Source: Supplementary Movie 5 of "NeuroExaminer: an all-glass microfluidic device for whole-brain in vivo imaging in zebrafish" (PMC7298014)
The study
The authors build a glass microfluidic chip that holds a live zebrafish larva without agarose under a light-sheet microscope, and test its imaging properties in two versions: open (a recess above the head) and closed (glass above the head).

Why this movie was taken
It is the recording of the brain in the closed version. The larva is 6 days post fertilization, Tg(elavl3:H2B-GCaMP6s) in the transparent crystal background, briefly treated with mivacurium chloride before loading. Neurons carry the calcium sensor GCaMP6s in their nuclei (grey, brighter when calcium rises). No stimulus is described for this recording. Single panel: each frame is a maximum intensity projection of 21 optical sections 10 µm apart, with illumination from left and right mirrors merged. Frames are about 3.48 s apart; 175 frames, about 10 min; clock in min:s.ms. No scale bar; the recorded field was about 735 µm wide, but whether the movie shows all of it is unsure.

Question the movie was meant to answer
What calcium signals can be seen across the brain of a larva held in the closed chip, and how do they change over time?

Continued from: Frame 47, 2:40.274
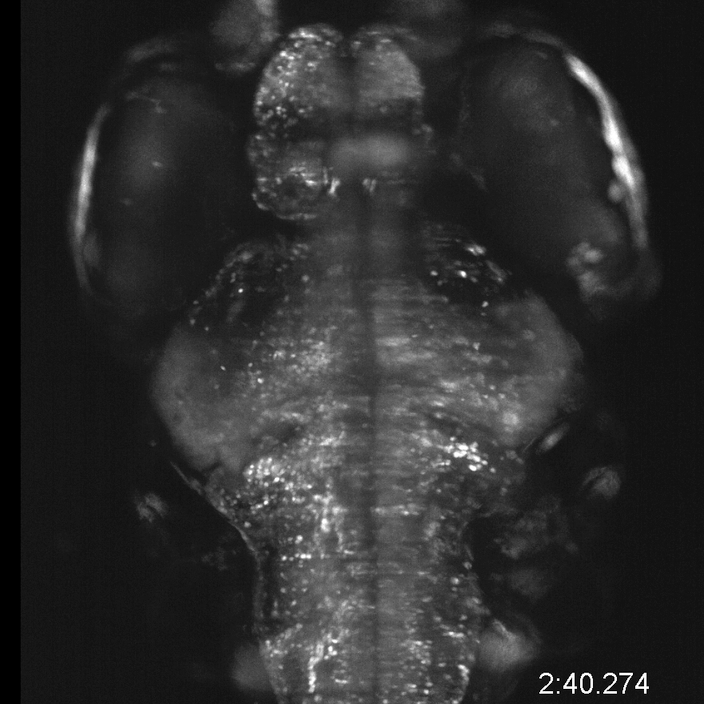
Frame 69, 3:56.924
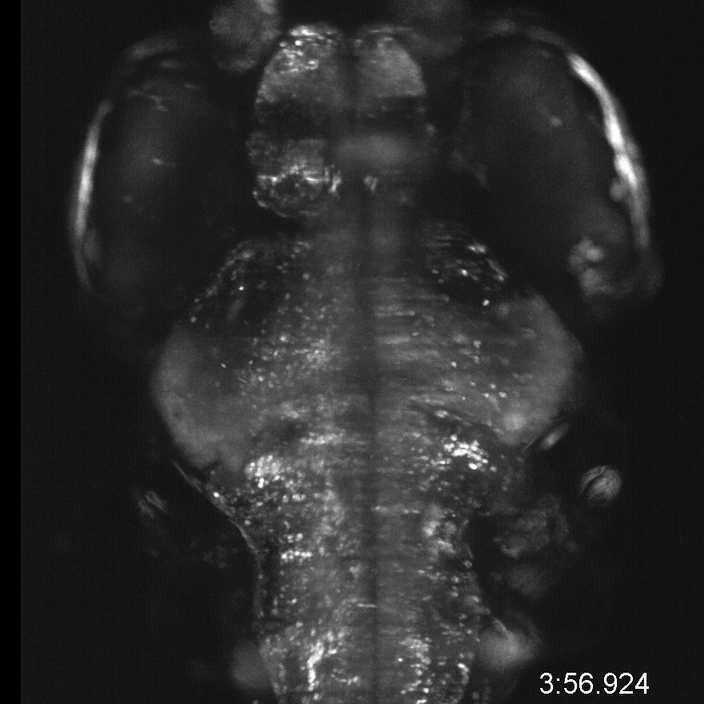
The hindbrain kept cycling, with three more shared bouts. They began at about 2:54, 3:15 and 3:40 and recruited both sides each time, with most of the usual medial, column and caudal midline neurons active together. Intervals of about 21 to 24 s match the last ones, so the network seems to have settled into a faster cycle than the 32 to 35 s of the first bouts. Recruitment is weaker than at first, especially in the caudal midline neurons, which suggests that drive or responsiveness is declining while the timing holds. After the 3:15 bout the column and caudal midline kept some signal past 3:30. The paired caudal groups dimmed in each bout and recovered after it, but by 3:57 their peak was lower than in the early rests.

Two slower populations followed other courses. A patch in the caudal midbrain on one side, probably tectum or its border, was bright at 3:18 and 3:32, then faded by 3:57. On the same side, neurons at the lateral hindbrain edge brightened by 3:18 and remained active through later quiet phases, so local firing probably outlasts the shared drive.

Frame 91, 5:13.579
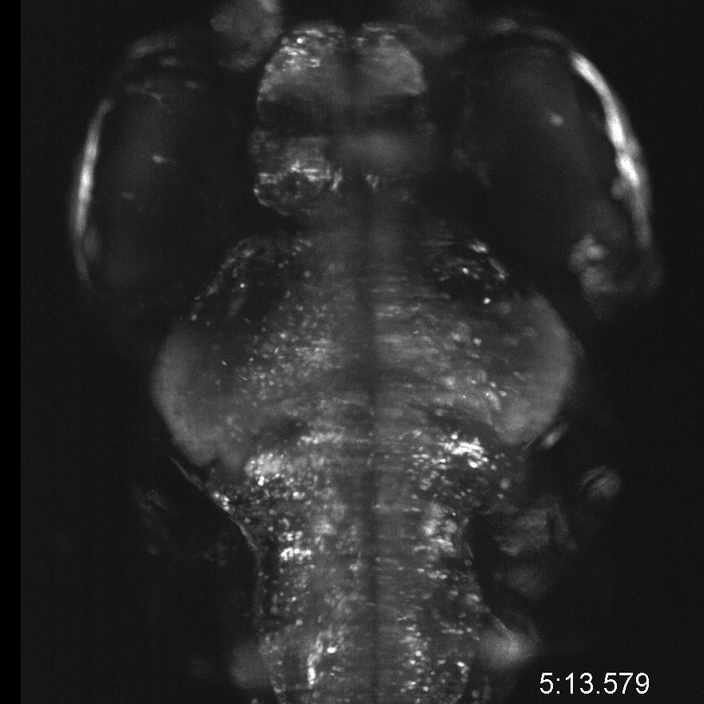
The hindbrain kept its cycle but recruited fewer neurons each time. A shared bout at 4:07 lit the medial groups on both sides and about half of the usual bout neurons; another at 4:32 to 4:35 recruited about a third, mainly the medial groups with a faint column and caudal midline. At 4:53 a weaker event was largely confined to the medial groups. These events are 21 to 24 s apart, so whatever paces the bouts kept running while its reach shrank, the caudal midline dropping out before the medial groups. Falling excitability, synaptic depression or waning arousal input could uncouple the followers in this way.

Nuclei at the cerebellar edge on one side were bright at 4:21, weaker during the 4:35 bout and strong again by 5:13, extending their opposite timing. The paired caudal groups now change little and settle at a lower level, so the silencing weakens together with the drive. The deep forebrain patch has also dimmed overall.

The lateral hindbrain is slowly brightening on both sides, more strongly on one, through bouts and rests alike, so a sustained change separate from the cycle has begun.

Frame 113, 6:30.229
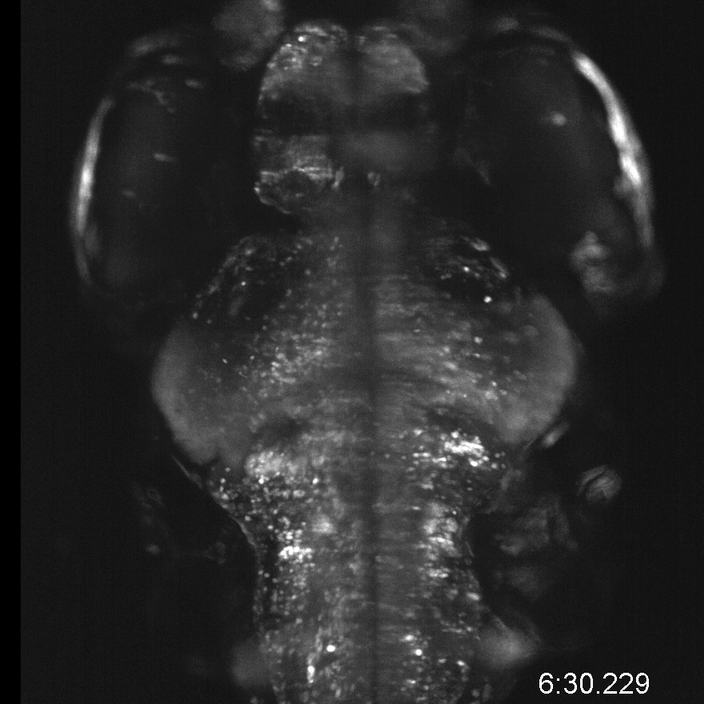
The hindbrain's shared bouts have nearly died out. Two faint events remain, at 5:17 and about 5:35, and both are small rises in the medial groups, clearer on one side, with almost no response in the column or caudal midline neurons. They still fall about 20 to 24 s after one another and after the last event, so the pacing seems to have outlived the recruitment before fading itself. After about 5:45 no event gathers the network. Excitability or arousal input has probably fallen.

Slower local activity continues. Neurons in a one-sided caudal midbrain patch, probably tectum, brightened by 5:27, stayed high at 5:38, then faded, with little left by 6:30. Near 6:27 a cerebellar-edge nucleus and a hindbrain nucleus on the same side lit strongly within one or two volumes without recruiting the network. The lateral hindbrain goes on brightening on both sides.

The caudal hindbrain groups shrank to fewer bright nuclei, while a few nuclei among them grew steadily brighter, so neighbouring cells are diverging without any visible bout.

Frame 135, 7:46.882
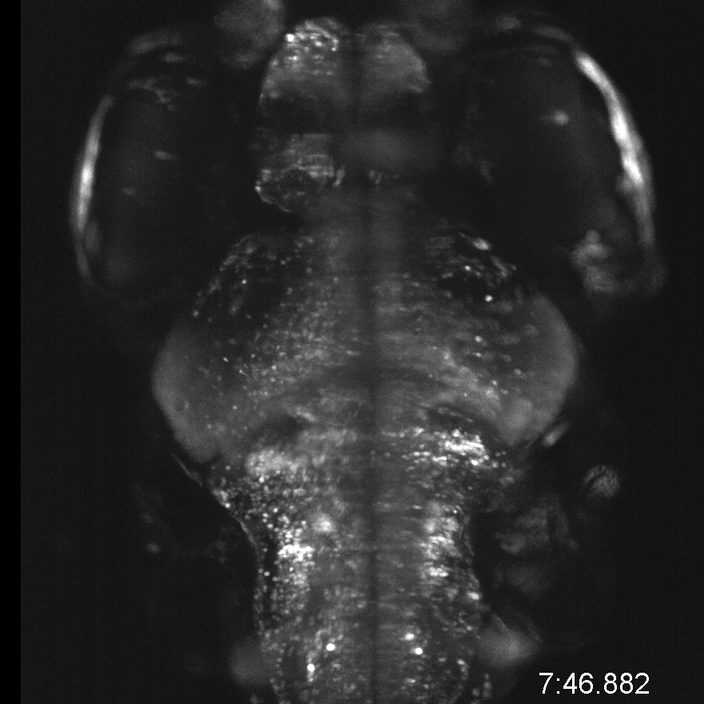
The hindbrain is no longer cycling: no volume in this interval shows the shared bout pattern. Every volume was compared, so a run of 10 s bouts would not have been missed. The network has probably lost excitability or arousal input.

Activity is now local and one-sided. A few medial nuclei lit on one side near 6:51 to 6:54 and faded over some 20 to 30 s without their partners, so local firing there need not recruit the other side. Neurons at the opposite caudal midbrain border, probably tectum, rose sharply by 7:19, were still bright at 7:33 and had faded by 7:47, another local episode independent of hindbrain bouts.

At 7:47 a cluster at the front of the forebrain on one side, perhaps olfactory bulb neurons, brightened severalfold in a single volume. A rise confined to several neighbouring nuclei fits a burst of firing. The lateral hindbrain keeps brightening on both sides, and the few very bright caudal nuclei are gaining signal on both sides too, so a slow sustained change continues beneath the brief local events.

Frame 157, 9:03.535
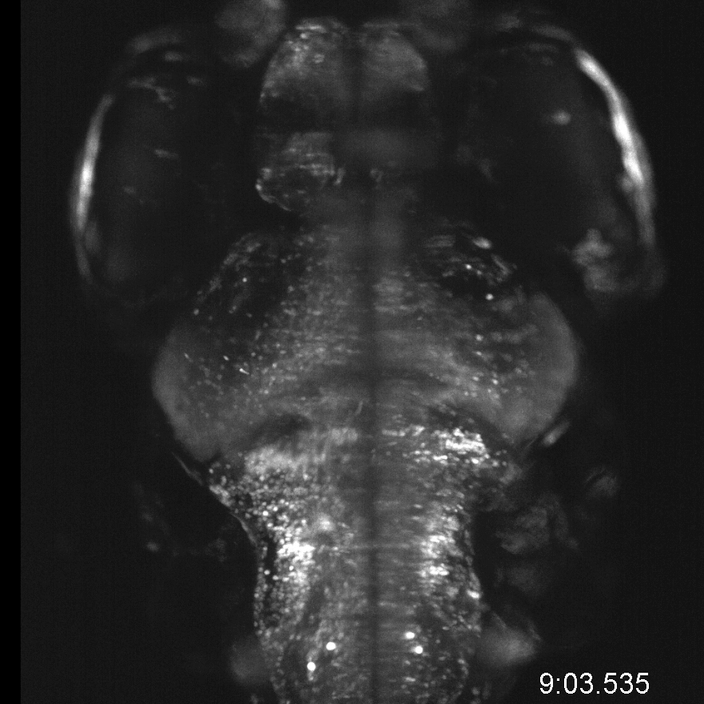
The hindbrain remains out of its shared bout state: no volume shows the medial groups, column and caudal midline neurons active together. This strengthens the view that the rhythm has stopped, probably because excitability or arousal drive fell.

Brief local firing continues. The front forebrain cluster on one side lost its signal within about four volumes, by 8:01, as a short burst followed by nuclear calcium clearance would. A few medial hindbrain nuclei on one side lit between about 8:04 and 8:11 and were only partly faded by 8:25, taking some 40 s to decline, again without recruiting partners across the midline. Such a slow decline suggests that firing tapered off.

The lateral hindbrain keeps brightening smoothly on both sides, with no step. In the separate optical sections the rise spans many depths without a clear change in the depth of the signal, so sustained firing or accumulating nuclear calcium explains it better than tissue tilting into view. A few caudal nuclei on both sides have reached the top of the display range, after rising over the preceding minutes, while many around them have dimmed.

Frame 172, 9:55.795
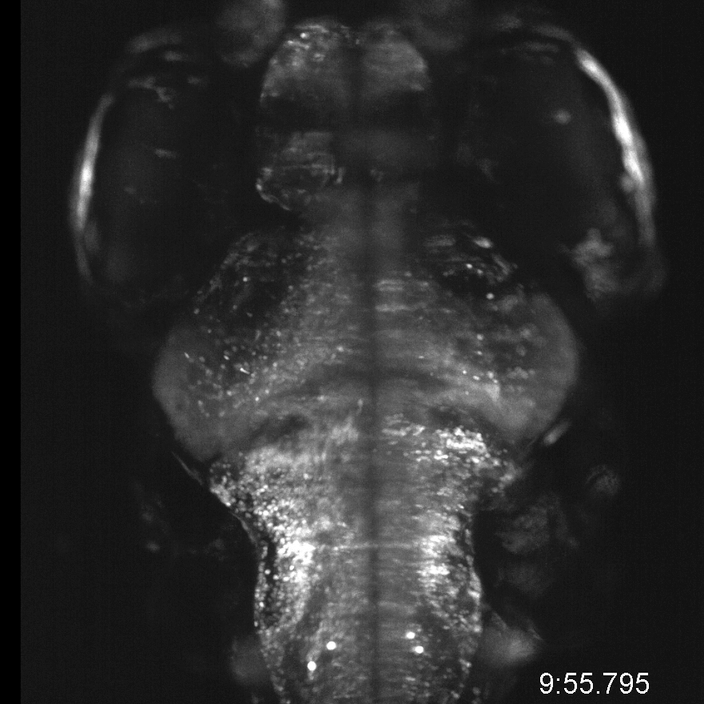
The hindbrain stays out of the shared bout state to the end of this stretch: no volume shows the medial groups, column and caudal midline neurons active together. The network that cycled early on has probably lost excitability or arousal input.

Firing remains local. A few medial hindbrain nuclei on one side lit from about 9:14 to 9:21 and were still well above rest at 9:31, again without partners across the midline. Near 9:52 to 9:56 a nucleus in the caudal midbrain on each side brightened over two or three volumes, and single nuclei at the front of the forebrain flickered from volume to volume. These separate courses fit independent local firing better than one movement of the whole brain.

Meanwhile the slow brightening gains pace and spreads. It is strongest in the lateral hindbrain on both sides but now includes the hindbrain midline and tissue around the medial groups, whereas the forebrain keeps dimming. Sustained firing or failing calcium clearance could raise the hindbrain signal. The few brightest caudal nuclei sit at the top of the display range, so their apparent steadiness says nothing about whether they fire.

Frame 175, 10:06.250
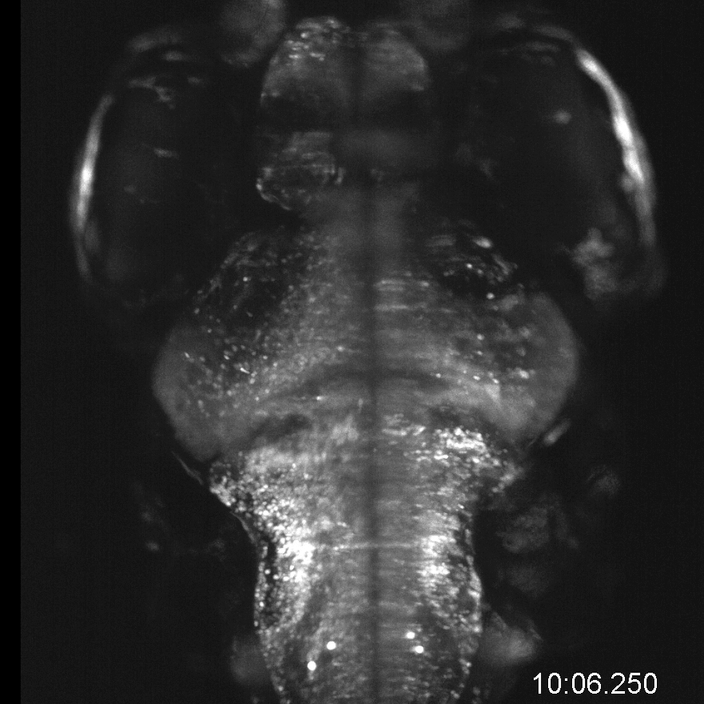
The hindbrain's shared network stays at rest to the end of the recording: in none of these last volumes do the medial groups, hindbrain column or caudal midline neurons light together. A rest this short would fit between two early bouts, so it only extends the long quiet period.

A few midbrain neurons probably fired on their own. A single nucleus at the caudal midbrain border, near the midline, brightened over successive volumes to 10:06, a gradual rise that fits accumulating nuclear calcium. One or two nuclei in the opposite tectum rose over the same volumes, one of them by about half within 10 s.

The lateral cerebellar and hindbrain clusters changed little over these 10 s beyond continuing their slow rise. Their signal could reflect sustained firing or loaded calcium, but it shows that loss of reporter signal does not explain the missing bouts.

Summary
The larval brain is a network of forebrain, midbrain, cerebellum and hindbrain circuits. Firing admits calcium, and the nuclear sensor H2B-GCaMP6s reports bouts of firing over seconds. Early on, medial groups, probably in the anterior hindbrain beneath the cerebellum, repeatedly became active on both sides together with a hindbrain column, caudal midline neurons, medial midbrain and a deep forebrain population. Nine strong bouts began near 0:03, 0:38, 1:10, 1:44, 2:05, 2:30, 2:54, 3:15 and 3:40, lasting about 10 to 20 s. Intervals shortened from 32 to 35 s to about 21 to 25 s. Recruitment then shrank while the timing held: weaker bouts followed at 4:07 and 4:32, and faint events near 4:53, 5:17 and 5:35 were almost confined to the medial groups. After that, only local, often one-sided firing remained. One medial group was usually first to rise and fall. Paired dorsal caudal groups were bright between bouts and dim during them.

Over the whole recording, lateral hindbrain signal grew steadily on both sides, while forebrain, habenular and caudal groups faded. The bouts were probably internally driven, with muscle responses possibly blunted by mivacurium. The brain also drifted slowly forward by roughly 10 µm, but separate optical sections of the same recording show no bout-locked depth shift in the forebrain or eyes.

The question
The movie answers most of it. It shows nuclear signals from forebrain to caudal hindbrain, with the clearest dynamics in the hindbrain. The shared bouts are well supported by frames at 0:07–0:24, 0:38–0:49 and 2:02–2:19, with rest at 0:59 and activity at 2:09; the fading of recruitment shows when 3:19, 4:07, 4:35 and 5:17 are compared. From about 5:45 to 10:06 no volume shows a shared bout. Midbrain and front forebrain activity was more local. The movie does not identify cell types or resolve spikes at 3.48 s per volume, and bleaching is not separated from falling calcium in the forebrain. Projection hides depth, and scatter weakens left-right comparison. In the open-chip recording of the same study there is no such early cycle, but a few shared midbrain and hindbrain events occur after about 7:50. One recording of each version cannot show whether the chip causes the difference.

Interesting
1. The hindbrain cycled, and its pacing outlived its recruitment: events stayed about 20 to 28 s apart while caudal neurons dropped out first and the medial groups last. A pacing source in or near the medial groups, losing its grip on its followers, would explain this; falling arousal, habituation to light or confinement, or a changing drug effect could be the cause. I am confident about the sequence, less about the cause. Record fictive swimming from motor nerves, with and without mivacurium and in both chip versions, and silence the medial groups.

2. The paired caudal groups opposed the bouts. They dimmed in place, without reappearing in neighbouring sections, and at a rate compatible with sensor decay of about 3.5 to 4 s [PMC8154985], so movement is not needed to explain them. I am fairly confident that their activity really falls; that inhibition does it is a guess. Image faster, track cells in three dimensions and silence candidate inhibitory neurons.

3. Lateral hindbrain signal rose on both sides from about four minutes on, through many depths and fastest near the end, and four caudal nuclei climbed to the top of the display range. The rise began as the bouts weakened. Sustained firing, calcium overload or failing health could explain it; depth drift is unlikely to be the main cause. My confidence in a real signal rise is high, in its meaning low. Use a calcium-insensitive nuclear marker, longer recordings and a viability test.

